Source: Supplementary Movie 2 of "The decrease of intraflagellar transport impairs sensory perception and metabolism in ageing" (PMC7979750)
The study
The authors use the nematode C. elegans to study ageing of sensory cilia, the endings of sensory neuron dendrites. They film intraflagellar transport (IFT), the two-way movement of protein complexes along ciliary microtubules, in living worms of different adult ages.

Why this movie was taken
Daf-2(-) mutants have defective insulin/IGF-1 signalling and are long-lived; they were imaged to compare with normally ageing wild-type worms, which are not in this movie. The signal (white on black) is CHE-11::GFP, a core IFT-A component (IFT140) tagged at its own gene, in phasmid cilia. Three panels side by side, left to right: day 1, day 10 and day 20 of adulthood. Worms were anaesthetised with levamisole and imaged by spinning disc confocal (200 ms exposure). The printed clock runs from 0 to 20 s over 62 frames. Scale bar 2 µm. The base and tip of the cilia are not labelled.

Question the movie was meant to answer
How does CHE-11::GFP move along the cilia of daf-2(-) mutants at each age, and does this differ between ages?

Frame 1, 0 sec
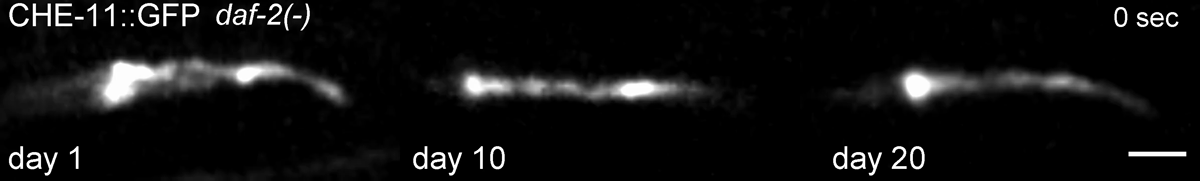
Each panel shows phasmid cilia, the microtubule-based endings of sensory dendrites in the worm's tail. From other work, kinesin-II and OSM-3 carry IFT trains from base to tip, along doublet microtubules in the middle segment and then singlets in the distal segment, where OSM-3 works alone. Dynein-2 brings trains back. CHE-11 (IFT140) belongs to IFT-A, which is needed for retrograde return and membrane-protein entry, so its GFP tag should report trains moving both ways. The test is whether neurons with reduced insulin/IGF-1 signalling keep this traffic going to day 20.

At this instant CHE-11 is present along the cilia at all three ages, over roughly 8 µm. It is concentrated at one end, probably the base, where IFT proteins normally gather before entry; faint signal beyond that end at day 1, probably dendrite, supports this. The day 1 base is broad and irregular, perhaps two neighbouring cilia (PHA and PHB), whereas the day 20 base is one compact spot. CHE-11 also forms a bright patch about 5 µm out at days 1 and 10, weaker at day 20. This could be pooling near the middle-distal junction, clustered trains or overlapping cilia. A single frame cannot separate moving from stalled trains, and brightness alone does not measure transport.

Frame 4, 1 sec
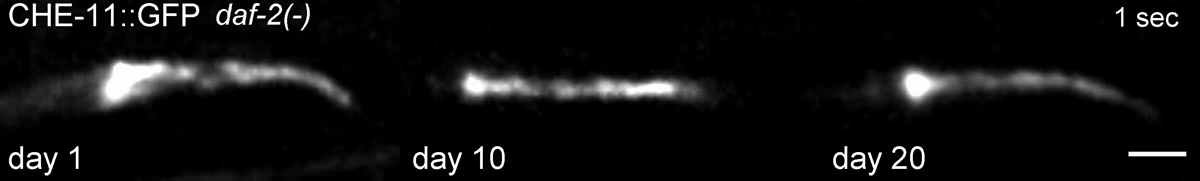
At day 1, IFT-A is being carried toward the tip. A faint CHE-11 spot in the middle of the cilium advances by about 1.2 µm in this second, then merges into the signal ahead. This is probably an anterograde train; in other work such trains run at about 0.7 µm/s in the middle segment and faster in the distal one, but one track is too few to give a speed. A fainter spot on a parallel path fits two neighbouring cilia.

The bright day 1 patch extends tipward and dims as CHE-11 moves on ahead of it, yet an enrichment stays at the same place, where the broad, two-stranded shaft narrows to one. Trains therefore probably pass through a standing bright site, perhaps where the PHA and PHB cilia converge, rather than the patch itself being one train. The day 10 patch breaks into smaller pieces, again as expected if trains pass through it. The basal concentrations barely change, as expected of a standing IFT pool exchanging with moving trains.

At day 20, CHE-11 redistributes faintly along the shaft, but no train can be followed confidently, so motility there remains unresolved.

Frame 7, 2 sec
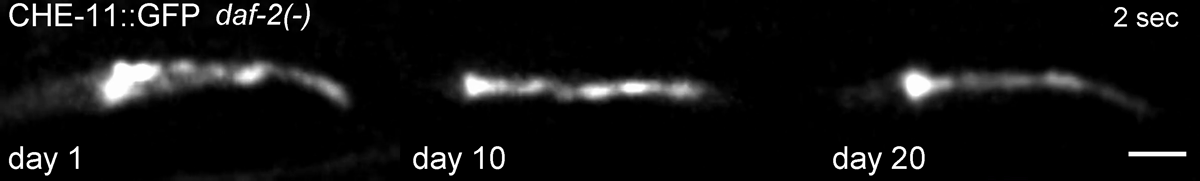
IFT-A keeps entering and moving tipward at day 1. Two faint CHE-11 spots near the base advance through successive frames, one by about 0.5 µm in the last two-thirds of a second, the other by about 1 µm over the full second. This fits trains hauled by kinesin-II with OSM-3 and adds to the single track seen earlier. Farther out, CHE-11 compacts into a bright spot at the standing enrichment. The spot only creeps, but the train lighting it up moves on at close to 1 µm/s, so a static bright site crossed by a train explains this better than a slow train.

At day 10, the distal patch resolves into three concentrations as trains that had overlapped move apart. The middle two look nearly fixed because they lie on a standing bright stretch; relative to it, CHE-11 crosses the middle of the cilium at about 1.1 µm/s, so no pause is needed. Closer to the base, CHE-11 extends tipward by roughly 0.6 µm, probably an entering train.

At day 20, a faint, broad enrichment now drifts about 1 µm tipward along the shaft, the first plausible anterograde transport at this age, though it is too diffuse for a reliable speed. No return train is clear at any age.

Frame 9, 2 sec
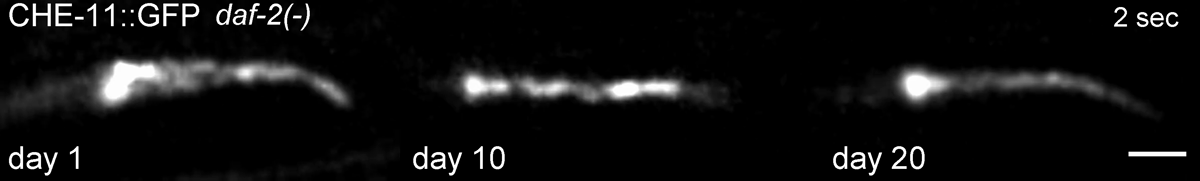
IFT-A is moving tipward most legibly at day 10. A faint CHE-11 spot in the middle of this cilium advances in even steps by about 0.85 µm in roughly two-thirds of a second, about 1.3 µm/s. That is closer to OSM-3-driven rates than to kinesin-II's, though one short track is imprecise. The brighter concentrations ahead of it blur together, then separate again farther out, most simply because several trains are advancing in file through the standing bright stretch. Their identities are lost during the overlap, and an oncoming train could also be involved.

At day 1, the bright mid-cilium patch dims as a train leaves it, moving about 1 µm tipward, and another train comes up from behind. A small spot nevertheless remains at the old position, which supports a fixed bright site that trains cross.

At day 20, the mid-shaft enrichment flattens while faint signal extends farther toward the tip, compatible with trains entering the distal segment, but no single train is traceable. Basal pools persist at all ages, and return traffic remains unresolved.

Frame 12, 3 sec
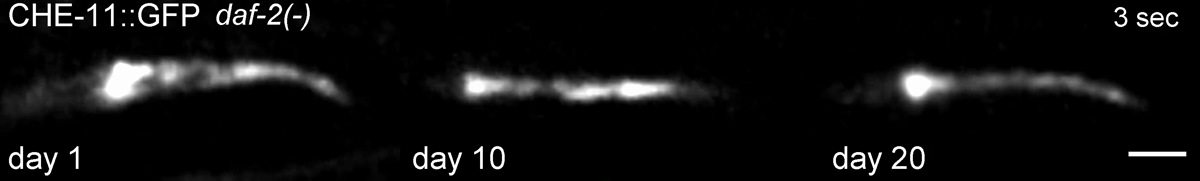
Transport runs both ways at day 10. One CHE-11 train in the middle of the cilium advances in nearly equal steps, covering about 1.1-1.2 µm in this second, which suggests processive, probably OSM-3-dominated movement. Ahead of it, the distal concentration keeps its place while trains reach and leave it, as a standing bright site would; trains need not pause there. A much fainter band of signal meanwhile travels baseward through the distal half at roughly 2 µm/s, crossing the oncoming trains. It is probably IFT-A being returned by dynein-2, for which about 1.7 µm/s is known from other work (PMC5331336).

At day 1, a CHE-11 spot separates from the basal pool, as expected of a train entering the cilium, and advances slowly, by only about 0.5 µm in the second.

At day 20, a faint spot in the distal part creeps about 0.4 µm tipward in two-thirds of a second, modest support for continuing transport. The outermost signal recedes by about 0.5 µm, which could be IFT-A leaving the tip or a slight change in focus.

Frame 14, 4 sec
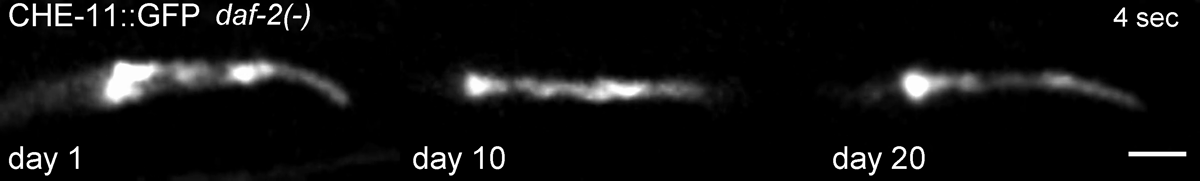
IFT-A keeps moving tipward at day 1, and the train that left the basal pool slowly is gathering speed. This CHE-11 spot advances about 0.5 µm in two-thirds of a second, roughly 0.7-0.8 µm/s, close to the middle-segment rate known from other work. Its earlier crawl was therefore probably a slow start; in other work kinesin-II and OSM-3 also move slowly across the transition zone and speed up beyond it (PMC11043347). Ahead of it, CHE-11 compacts into one bright spot as a following train arrives at the standing enrichment.

At day 10, a train in the middle of the cilium runs on at nearly 1 µm/s into the standing bright stretch as a leading portion leaves for the tip. The brightest point consequently falls back toward the base, which does not require the concentration itself to reverse. Separately, the faint baseward band at this age continues into the proximal half, again probably IFT-A returned by dynein-2.

At day 20, a faint CHE-11 spot appears just beyond the base, perhaps an entering train, while a mid-distal enrichment barely shifts. Clear return transport is still missing there and at day 1.

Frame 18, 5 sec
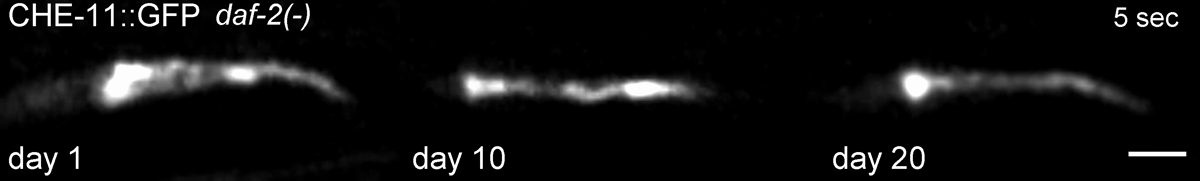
IFT-A at day 10 is carried straight through the distal bright stretch. The CHE-11 train entering it covers more than 1.3 µm in the interval, about 1.2 µm/s, while fainter signal behind follows at a similar speed. The bright stretch is therefore a place trains cross without evident slowing, not a held-up cluster. Faint baseward signal from the preceding seconds reaches the region near the base, completing a probable dynein-2 return along most of this cilium.

At day 1, a train in the middle of the cilium covers about 1 µm in a second and reaches the patch ahead. That patch stretches and separates, its leading part moving on while bright signal remains behind, so it again behaves as a standing site that trains cross.

At day 20, CHE-11 leaving the base extends tipward, and the dim gap ahead of it moves the same way at about 0.8-0.9 µm/s before filling in. This is the best evidence so far of anterograde transport at this age. A faint return train also begins to show in its outer half.

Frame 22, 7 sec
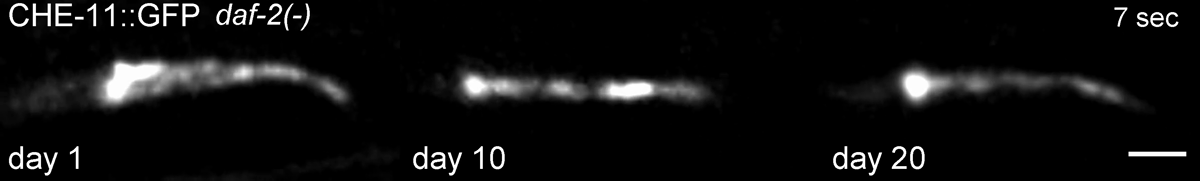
IFT-A moves both ways in the day 20 cilium. A faint CHE-11 band travels baseward from mid-shaft almost to the base at roughly 1.7 µm/s, the clearest return train so far and probably driven by dynein-2. Against it, the dim gap seen earlier continues tipward at about 0.9 µm/s, and CHE-11 extends outward from the base.

At day 1, IFT-A is carried into the distal part of the cilium. CHE-11 ahead of the bright patch moves outward, stretching and dimming it, and the dim gap farther out travels at roughly 1.3 µm/s, probably as OSM-3 carries trains along the singlet microtubules. Bright signal then reappears at the patch's old position, as expected of a standing site.

At day 10, two trains follow one another at about 1.1-1.2 µm/s, matching earlier tracks. The leading one reaches the distal bright stretch, which elongates and sends fainter CHE-11 toward the tip. Its brightest point then lies slightly nearer the base, explained by departure in front and arrival behind.

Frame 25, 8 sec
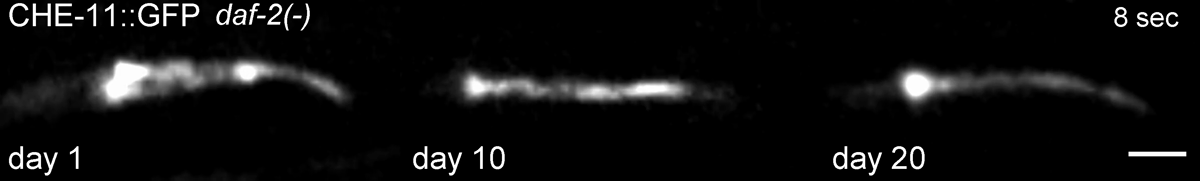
At day 10, IFT-A trains cross the distal bright stretch and head for the tip. CHE-11 moves outward through it by more than 1 µm in the second, at about the same 1.1 µm/s as trains nearer the middle, while a dimmer train follows at roughly 1.2 µm/s. The bright concentration itself appears to start slowly only because its fixed part fades as the train moves on, so neither a slowdown nor dynein-2 reversal is needed.

At day 1, CHE-11 draws together into a compact spot about 4.5 µm from the base that hardly advances, although the train feeding it approaches at about 1 µm/s and signal ahead evens out. Bright signal keeps re-forming here, where two strands of the shaft converge. Overlap of the PHA and PHB cilia is therefore a likely cause, and it is known in phasmids from other work (PMC5331336); slowing at the middle-distal junction is not required.

At day 20, enrichments along the shaft blur and a distal portion separates toward the tip, compatible with continuing transport but not traceable as one train.

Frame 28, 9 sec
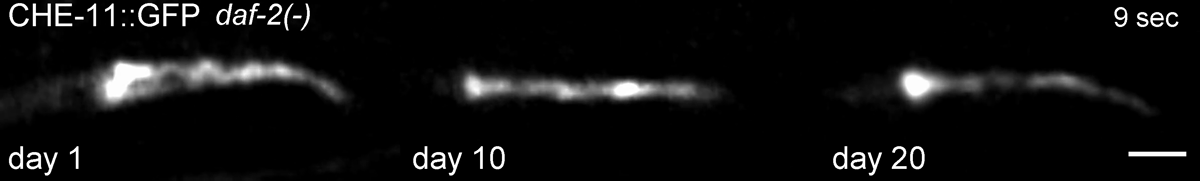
At day 1, IFT-A crosses the bright site and gains speed beyond it. Its leading CHE-11 advances about 1.3 µm in this second while a second train trails behind, and a third, nearer the base, moves more slowly, by roughly 0.6-0.9 µm. Trains thus speed up as they travel outward, as expected when kinesin-II gives way to OSM-3, though neither motor is visible.

At day 10, the leading train continues tipward at about 0.8 µm/s while dimming toward the thin distal end, so fading there need not mean dispersal or arrest. The train behind it moves about 0.9 µm outward into the standing bright stretch and so becomes a much brighter spot; no catch-up is needed. A faint band also runs baseward from mid-cilium, probably IFT-A returned by dynein-2.

At day 20, the mid-distal enrichment shifts tipward by a few tenths of a micrometre and CHE-11 extends outward from the base, consistent with ongoing anterograde transport.

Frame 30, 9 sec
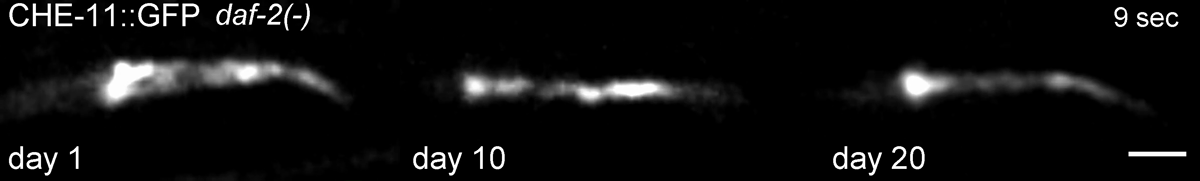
Day 1 IFT-A trains keep arriving at and leaving the standing bright site. CHE-11 stays compact about 4.5 µm from the base for two-thirds of a second, while signal ahead separates tipward by nearly 1 µm. Behind it, a fainter spot advances about 0.8 µm, and the dim gap following moves outward at roughly 1 µm/s. A fixed site lit by passing trains gives this pattern without any train stopping.

At day 10, the trailing train advances in even steps at about 1.2 µm/s. The distal bright stretch lengthens tipward while its rear stays put, as expected when a train leaves a site whose brightness persists. CHE-11 also extends outward from the base, consistent with entry, and the faint baseward signal seen in the last second reaches the proximal part.

At day 20, shaft signal evens out and the distal enrichment barely shifts. Weak baseward bands begin to cross its outer half, which would help to blur the outgoing trains, but this interval adds no clear anterograde track.

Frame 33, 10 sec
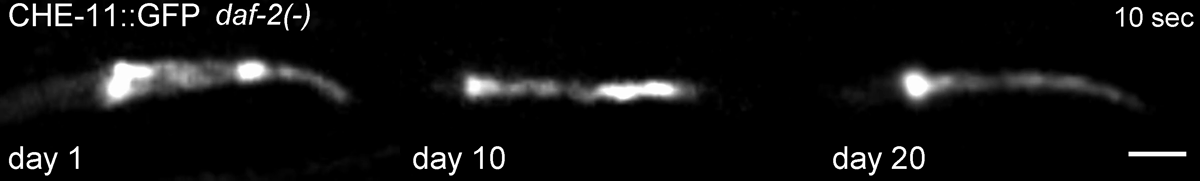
Day 10 trains follow one another through the bright distal stretch. The trailing CHE-11 train advances about 1.1 µm in this second, in line with its earlier pace, and reaches the rear of the distal concentration, so that the two form one long, two-part body. The leading part also moves outward, by roughly 0.7-0.8 µm, but it sits on the standing bright stretch, where part of the signal does not move. Apparent catch-up therefore does not show that the leading train is slower.

At day 1, CHE-11 trailing behind the bright spot is carried into it, leaving a dim gap that moves outward at about 1 µm/s. The spot compacts about 4.5 µm from the base, then creeps tipward by roughly 0.3 µm as the train passes through.

At day 20, the distal enrichment stretches tipward and evens out, consistent with moving trains, but no single anterograde track can be read. A faint band continues baseward at about 1.3 µm/s, probably IFT-A returned by dynein-2.

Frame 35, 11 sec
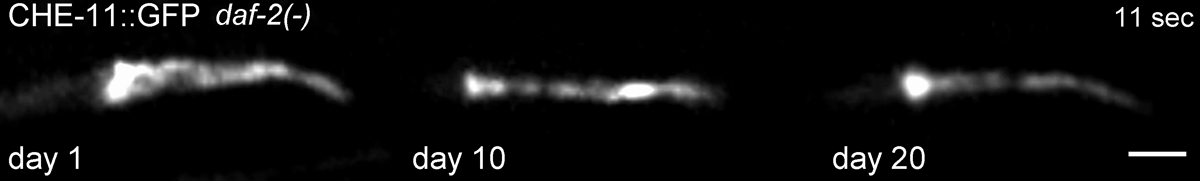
At day 1, an IFT-A train leaves the bright site within about two-thirds of a second. CHE-11 first stretches tipward, then the compact core dims as the leading part moves out by roughly 0.7 µm. Fainter trains behind advance at about 1 µm/s and the dim gap between them and the site fills. The site dims without disappearing, as expected when a train moves out of a place that is always brighter than its surroundings.

At day 10, the two-part body separates: the rear concentration advances about 0.5 µm and compacts, while the leading train dims and runs on toward the tip, probably along the singlets. CHE-11 also extends outward from the base, suggesting continued entry.

At day 20, a dim gap sharpens mid-shaft and shifts tipward by about 0.5 µm, with CHE-11 extending behind it and the distal enrichment's rear moving ahead. This strengthens the case for persistent anterograde transport, though one faint gap cannot establish its speed. The faint baseward band also persists in the inner half.

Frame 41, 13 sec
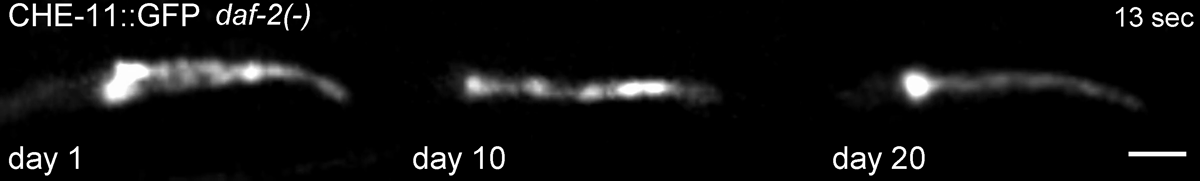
Motors carry a broad IFT-A train out of the proximal part of the day 20 cilium, the best track yet at this age. CHE-11 advances from under 2 µm to about 3 µm from the base in some 1.4 seconds, roughly 0.8-0.9 µm/s, even as the mid-shaft gap ahead fills and the rest of the shaft evens out.

At day 10, a train in the middle of the cilium advances about 2 µm in even steps at roughly 1.0-1.1 µm/s, with another following behind. The two ages thus differ modestly over the same stretch. The bright distal body splits and its front advances, then fades while bright signal reappears closer to the base, as expected when one train leaves the standing bright stretch and another arrives.

At day 1, CHE-11 compacts again about 4.5 µm from the base as a trailing train reaches the standing site. The site itself creeps only about 0.4 µm, but the train comes in and out without a stop, covering some 2.5 µm at about 1.2-1.3 µm/s. A pause at the motor handover is therefore not needed, and handover is known from other work to be gradual (PMC5331336).

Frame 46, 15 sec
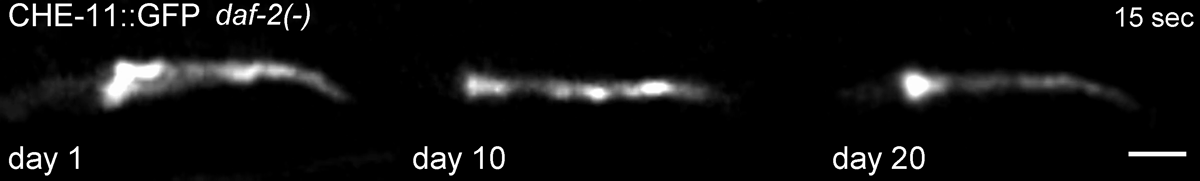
At day 10, motors carry an IFT-A train from the proximal to the middle part of the cilium without a visible pause. This CHE-11 spot advances in fairly even steps by about 2.0-2.1 µm in roughly 1.7 seconds, about 1.2 µm/s. The train ahead runs at about 1.1 µm/s until it enters the distal bright stretch, whose leading signal dims and moves toward the tip. The brightest point there falls back briefly, then advances again, because an arriving train takes over from a departing one. The followed train ends brighter as it nears this stretch, so brightening alone does not show that it gathered material.

At day 1, trailing CHE-11 reaches the bright site, which then creeps tipward by about 0.5 µm and spreads as trains pass. Signal also extends from the base, consistent with entry. Near the end of the interval a faint return train sets off baseward from the distal part.

At day 20, the broad train followed earlier moves on to about 4 µm from the base, roughly 0.6-0.7 µm/s over this interval. It blurs late, so the speed is approximate.

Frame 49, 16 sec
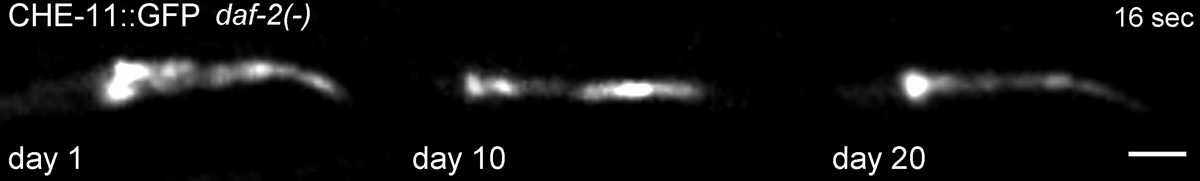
At day 1, IFT-A returns as well as advances. A faint CHE-11 band moves baseward from the distal part through the bright site at about 1.5 µm/s, the clearest return train at this age and probably driven by dynein-2. Meanwhile CHE-11 separates from the basal pool, and a fainter train ahead of it covers nearly 1 µm tipward in the second. The bright site barely shifts at first, then its peak moves about 0.4 µm tipward; trains in both directions cross it, so it marks a place rather than a stalled train.

At day 10, the mid-cilium train moves into the distal bright stretch and merges with it into one elongated body, while the signal ahead advances. A fainter train follows at about 1 µm/s, leaving a dim stretch behind it. Arrival at a standing site explains the brightening without catch-up. Faint baseward signal also crosses the inner half.

At day 20, the broad train followed since about 12 s reaches 5 µm from the base and brightens into a compact enrichment that advances little in the last two-thirds of a second, while faint signal reaches farther toward the tip. A brief pause or a weak standing bright site could account for this.

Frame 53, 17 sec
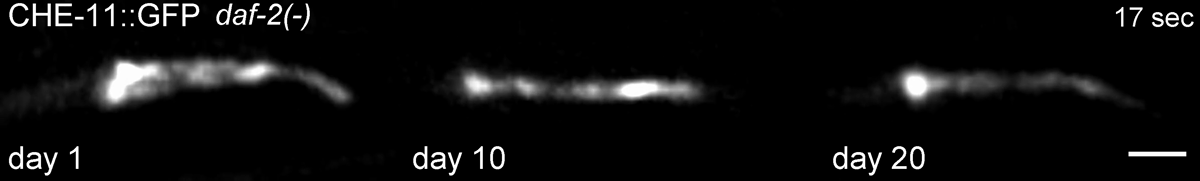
The day 20 IFT-A train moves on toward the tip after its brief halt. Its CHE-11 enrichment stretches, then re-forms more than 1 µm farther out, roughly 0.8-1 µm/s if it is one train, with faint signal following. Since leaving the proximal part about five seconds ago it has averaged roughly 0.8 µm/s, so anterograde transport runs far along this aged cilium. A faint baseward band meanwhile crosses its middle.

At day 1, a train beyond the basal pool advances about 1 µm at roughly 0.8 µm/s, again close to the middle-segment rate. The return train that had crossed the bright site continues into the proximal half. The site's brightest point shifts baseward and then tipward again, most simply as one outgoing train leaves and the next arrives. CHE-11 also brightens toward the tip, consistent with arrival.

At day 10, the elongated body separates: its leading part draws away by about 0.8 µm in a second while the bright centre stays, as a standing site would. Nearer the base, a train accelerates away from the pool.

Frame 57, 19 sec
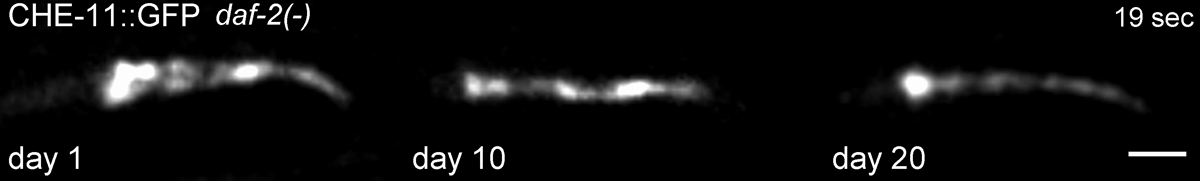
Motors are still carrying IFT-A outward in the day 20 cilium. A faint CHE-11 enrichment beyond the base advances by about 0.9 µm in 1.3 seconds, roughly 0.7 µm/s, with the dim gap ahead keeping pace and new signal extending from the base behind it. Farther out, the train followed since about 12 s nears the distal end. Trains at this age gain little speed along the shaft.

At day 10, by contrast, a train moving out over much the same stretch covers about 1.4 µm at roughly 1.0-1.1 µm/s, while a fainter one ahead enters the distal bright stretch. The brightest point there shifts tipward by about 0.5 µm, then falls back as the leading part moves off, the usual result of departure in front and arrival behind at a standing site.

At day 1, the bright site releases its leading CHE-11 toward the tip, then brightens again about 4.5 µm from the base as another train arrives. Faint baseward signal begins to enter from the distal part, probably another dynein-2-driven return.

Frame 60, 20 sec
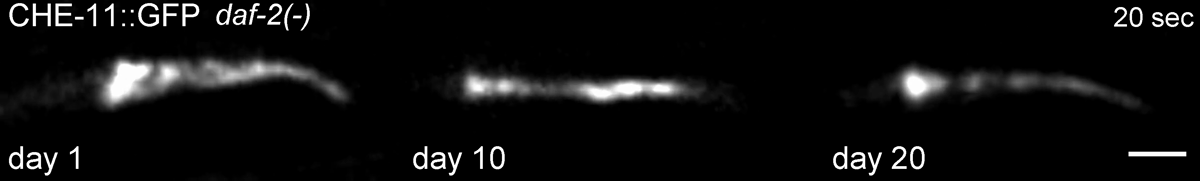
Motors are moving IFT-A tipward at all three ages as the movie ends, and day 20 shows a clear sequence. Two faint CHE-11 trains beyond the base there advance in file by about 0.7 µm each in this second, and a gap opens behind the first as it leaves the basal pool. At day 1, a train separates from the base at a similar 0.6-0.7 µm/s, so transport through the first part of the aged cilium is not evidently slowed.

Farther out the ages differ. At day 10, a train covers about 1.1 µm in the same second over the stretch beyond, reaching the distal bright site, whose leading part has pulled ahead; the brightest point slips slightly baseward because of this departure and arrival. At day 1, trains behind the bright site also advance while its compact core dims, and faint baseward signal crosses the distal part.

Anterograde transport therefore persists to day 20 in these daf-2(-) cilia, apparently slower beyond the proximal part. One cilium panel per age cannot establish whether that is a true age effect.

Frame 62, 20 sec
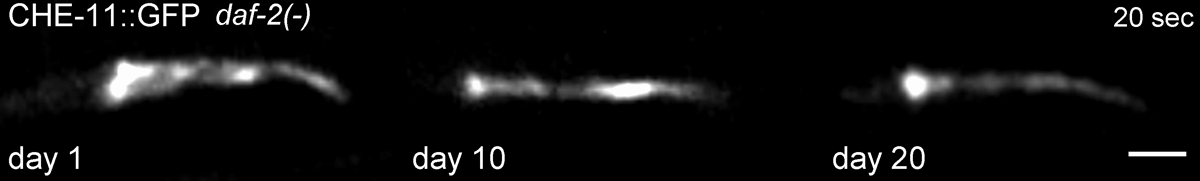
IFT-A trains are still leaving the base and crossing each cilium in the last frames. At day 20, the two trains followed in the last second blur somewhat but keep advancing, each by roughly 0.6 µm in two-thirds of a second, so anterograde transport continues there to the end.

At day 1, diffuse CHE-11 condenses again into a compact spot about 4.5 µm from the base, its peak creeping tipward as it brightens. Signal ahead pulls away at about 1.1 µm/s, opening a dim gap, while a fainter train behind closes in. The spot is again the standing bright site lit by an arriving train; overlap of the two phasmid cilia there is a likelier cause than a motor handover, though the movie shows neither directly. Nearer the base, another train advances by about 0.4-0.5 µm.

At day 10, a train enters the rear of the distal bright stretch, which becomes one body as its leading part dims toward the tip. A train beyond the base also advances. One cilium per age leaves open whether the slower distal speed at day 20 is general.

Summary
IFT trains carry cargo along ciliary microtubules: kinesin-II and OSM-3 drive them tipward, and dynein-2 returns them. CHE-11::GFP reports IFT-A in this traffic but does not show the motors. At all three ages, IFT-A kept a bright pool at the presumed base while trains left it throughout the 20 s.

Trains set out slowly, at about 0.65-0.7 µm/s in the first 2 µm at every age. At day 1 they then sped up to about 1.0-1.1 µm/s in the middle of the cilium and 1.3 µm/s distally. At day 10 they ran at about 1.1-1.2 µm/s beyond 2 µm. At day 20 they stayed near 0.75-0.85 µm/s; the best train there crossed from 2 to about 7 µm between 12 and 19 s. Bright patches about 4.5 µm from the day 1 base and nearly 6 µm from the day 10 base kept their places while trains crossed them without slowing. Faint return trains, probably dynein-2-driven, appeared at about 3-6 s at day 10, 5-7 s at day 20 and 15-18 s at day 1, at roughly 1.5-2 µm/s; later ones at day 20 ran nearer 1.3 µm/s.

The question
CHE-11 moves in both directions at every age, clearly tipward and more faintly baseward. Days 1 and 10 are alike at matched positions, apart from slightly faster distal movement at day 1. Day 20 matches them near the base but is about a quarter to a third slower beyond 2 µm, so transport is kept to day 20 with a moderate loss of speed in this cilium. For comparison, the same measurement on the study's companion wild-type movie gives about 0.9-1.0 µm/s at day 1 but only about 0.35-0.4 µm/s in mid-cilium at day 10. This suggests that reduced insulin/IGF-1 signalling preserves IFT speed, but each age and genotype is one panel, so it is an illustration, not a test.

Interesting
First, the fixed day 1 patch lies where two strands of the shaft converge. Overlap of the PHA and PHB cilia, known from other work (PMC5331336), is its likeliest cause, with a static IFT-A store or sharper focus as alternatives. The brightest point creeps, then jumps back as trains pass, which mimics bunching and release. I am confident that it is fixed and not slowing trains, less so of its cause. Labelling PHA or PHB alone would test it. The day 10 patch behaves alike, but no convergence can be seen there.

Second, trains accelerate strongly beyond the base at days 1 and 10 but hardly at day 20. This fits gradual handover from kinesin-II to the faster OSM-3, which could be weaker with age. I am fairly sure of the speeds in these cilia but guessing at the cause. Two-colour imaging of tagged motors in many worms of each age would test it.

Third, return traffic is much fainter than outgoing traffic at all ages, perhaps because return trains are smaller or more dispersed. The streaks exceed those expected by chance, but individual speeds are approximate. Faster, brighter imaging with dynein-2 labelled would show whether return also slows with age.

